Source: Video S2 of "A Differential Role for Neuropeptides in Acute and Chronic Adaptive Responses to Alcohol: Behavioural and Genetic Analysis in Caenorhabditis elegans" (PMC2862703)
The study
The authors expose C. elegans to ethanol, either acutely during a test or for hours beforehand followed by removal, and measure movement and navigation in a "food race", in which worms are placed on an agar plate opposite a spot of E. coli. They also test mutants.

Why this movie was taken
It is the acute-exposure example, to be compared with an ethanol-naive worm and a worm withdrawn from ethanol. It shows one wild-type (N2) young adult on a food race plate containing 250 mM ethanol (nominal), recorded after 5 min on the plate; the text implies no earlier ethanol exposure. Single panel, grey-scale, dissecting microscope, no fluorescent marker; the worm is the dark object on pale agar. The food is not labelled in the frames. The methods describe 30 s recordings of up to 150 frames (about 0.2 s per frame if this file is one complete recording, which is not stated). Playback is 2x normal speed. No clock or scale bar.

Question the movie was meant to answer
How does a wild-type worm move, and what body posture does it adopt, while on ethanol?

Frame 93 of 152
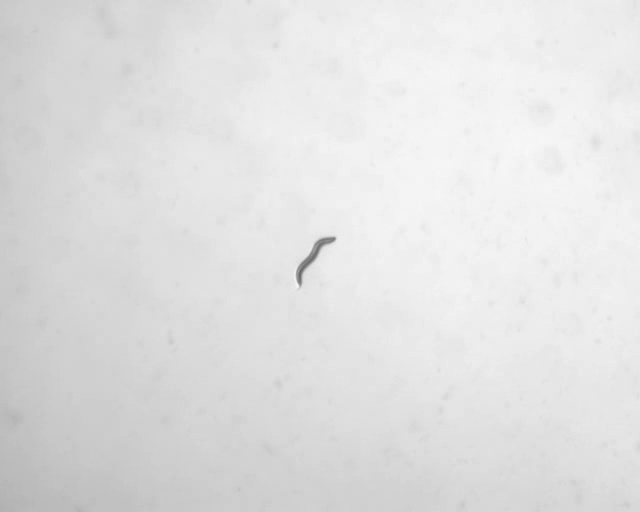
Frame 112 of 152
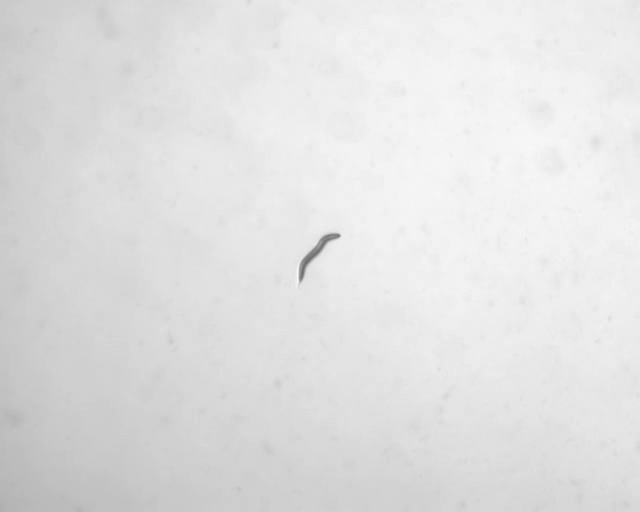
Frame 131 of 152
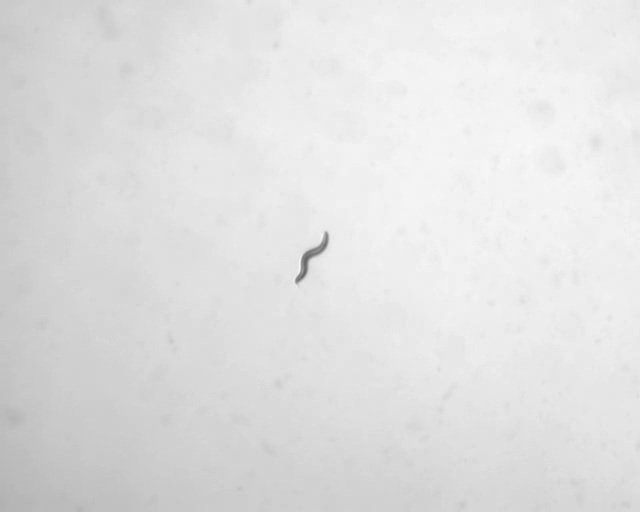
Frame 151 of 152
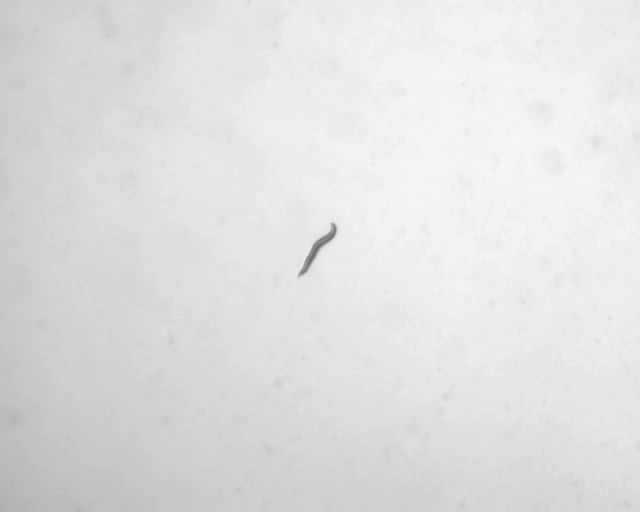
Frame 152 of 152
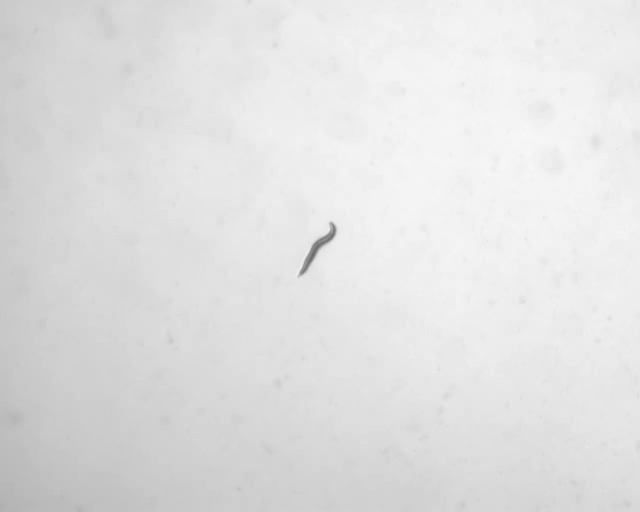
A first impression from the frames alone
Bend depth recovers abruptly with a reversal, then fades within about one forward cycle. Seen in frames: the body is nearly straight at frame 121, forms a clear S by 126-131, keeps much of it at 139-143, then flattens until the rear half is almost straight at 151-152. The body's other deep S (about frame 52) also follows the weak backward wave at 23-32, though with a delay, so that link is looser. Inference: the command switch may briefly raise motor neuron or muscle recruitment, or reset a drive that runs down under ethanol. Shallow posture would then depend on behavioural state and not be a fixed muscle ceiling. Only one clear event supports this.

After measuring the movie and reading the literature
Drunk worm bends deeper after backing up
A worm on alcohol bent its middle about twice as deeply around one clear reversal, and the apparent fading is largely that one deep bend running back out through the tail; with so few worms filmed, whether this is special to alcohol cannot be told.

A wild-type worm on 250 mM ethanol creeps forward with a shallow wave, reverses clearly once, and looks much more bent during and after that reversal. The first reader proposed that the reversal restores bend depth, which then runs down.

First, what could not be tested: cause, and specificity to ethanol. There is one exposed wild-type worm, and the one naive wild-type worm goes straight into an omega turn.

The posture change is real. Midlines were traced in all 152 frames. The worm backs up in frames 122-128, by about 12% of body length. Mean absolute curvature rises from 1.56 to 3.15 radians per body length between frames 121 and 125, the largest four-frame rise in the movie. Peak mid-body curvature doubles from a median of 2.7 to 5.4, then falls to 2.1.

The 'fading' is partly a matter of position. The deep bend was already at the tail before the reversal. It weakened briefly, travelled to mid-body, then ran back and left the tail at full depth. A shallower bend born at the head followed. Curvature is rising again in the last frame.

Does it repeat? In the two ethanol worms, mid-body depth was higher after than before in 5 of 6 backward phases (shift test p=0.004, measure chosen afterwards). Mean curvature rose in 4 of 6, clearly in only 2. The egl-3 ethanol worm alone is not significant (p=0.06). In the naive egl-3 worm, depth rose after a brief backward phase at 42-43 and was back to baseline by 110-130, but did not rise across the long reversal itself, being already deep. The naive wild-type worm shows no rise in mean curvature during its reversal (3.98 before, 3.96 during). So the naive movies neither cleanly share the effect nor exclude it.

A rival is general vigour: depth tracks speed in both ethanol worms (r=0.52 and 0.34), but not in the naive ones (0.09 and -0.28). A fast forward bout at 50-58 was about as deep.

What survives is modest. In this worm, shallow posture on ethanol was not a fixed muscle limit. A link with reversals is likely but rests on few events. Command switching, recruitment and run-down of drive are inference.

The source paper reports a slightly shallow waveform, unchanged reversal frequency and time-averaged posture, and does not align bend depth to reversals. The nearest paper I opened shows that forward and backward movement use different motor oscillators, which makes direction-dependent bending unsurprising. The useful next test is reversal-aligned mid-body curvature in many exposed and naive wild-type worms.

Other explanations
1. Depth follows vigour in either direction (about 25%). For: mean |K| correlates with |speed| in both ethanol worms (main r=0.52, S6 r=0.34; no circular shift reached either), and a fast forward bout at 50-58 was as deep. Against: naive S5 r=0.09, S1 r=-0.28; main stays deep at 129-139 while speed is often near zero.
2. Ethanol-specific run-down of a drive that a reversal resets (about 12%). For: 5 of 6 ethanol backward phases are followed by deeper mid-body bending; S6 67-79 is followed by 4.91 then decay to 2.35; the next same-sign forward bend in main was 3.3-3.8 at mid-body against 0.9-2.9 for frames 57-89. Against: naive S5 also rises once and decays; S6 17-20 fell at mid-body and 141-149 did not deepen (mean |K| 3.25 before, 3.10 after; follow-up cut short by the movie's end); the decay in the main movie is not followed to its end.
3. Artefact of tracking, focus or compression (about 3%). Against: visible by eye, stable length, three measures agree.
4. Bend held passively in its groove. Against: it travelled about 35% of body length while the body moved about 12%.

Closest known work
Nearest opened: PMC5780044 (keyword passages). Same: backward and forward locomotion use different motor-neuron oscillators, with AVA controlling A-class neurons by state, so bending could differ by direction. Differs: no ethanol, and the passages read do not compare forward and backward bend depth.
PMC2862703 (source): shallow acute-ethanol waveform and preserved reversal rate; nothing aligned to reversals.
PMC9049526 (keyword passages): twk-40 loss gives deep curvature with extended backward movement; genetic, neuron unresolved, no ethanol.
PMC6062986 (keyword passages): tyramine and reversal-linked RME silencing; deep body bending in omega turns through SER-2; no ethanol.
PMC7986531 (keyword passages): measured amplitude forward and backward around touch; I did not reach the values.
PMC3969370: ethanol disinhibits crawl-like S-shapes in liquid; a different effect.
PMC6145852: model of forward and backward rhythm.
Left as new: only the ethanol, within-worm, reversal-aligned case. I did not find it plotted, and I did not find a paper stating outright that untreated worms bend more deeply around reversals.

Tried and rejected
Rejected: that the deep bend itself decays; it leaves the tail at full depth.
Withdrawn from my first draft: 'rises in 3 of 3 other movies' and 'naive worms refute it'. Immediate baselines do not support either. Also withdrawn: that frames 26-29 give no support; mid-body depth rose afterwards.
Withdrawn: a larger proportional boost on ethanol than in naive worms; the naive ratios depended on the baseline.
Technical: the first segmentation gave no output; a temporal background ate into slow worms; S6 was first tracked on debris, then with head and tail swapped. Head is the pale lower end; signed S6 numbers come from checks. |Speed| correlations do not depend on that sign. S1 ends swap at the omega turn, so S1 is used only to frame 31.

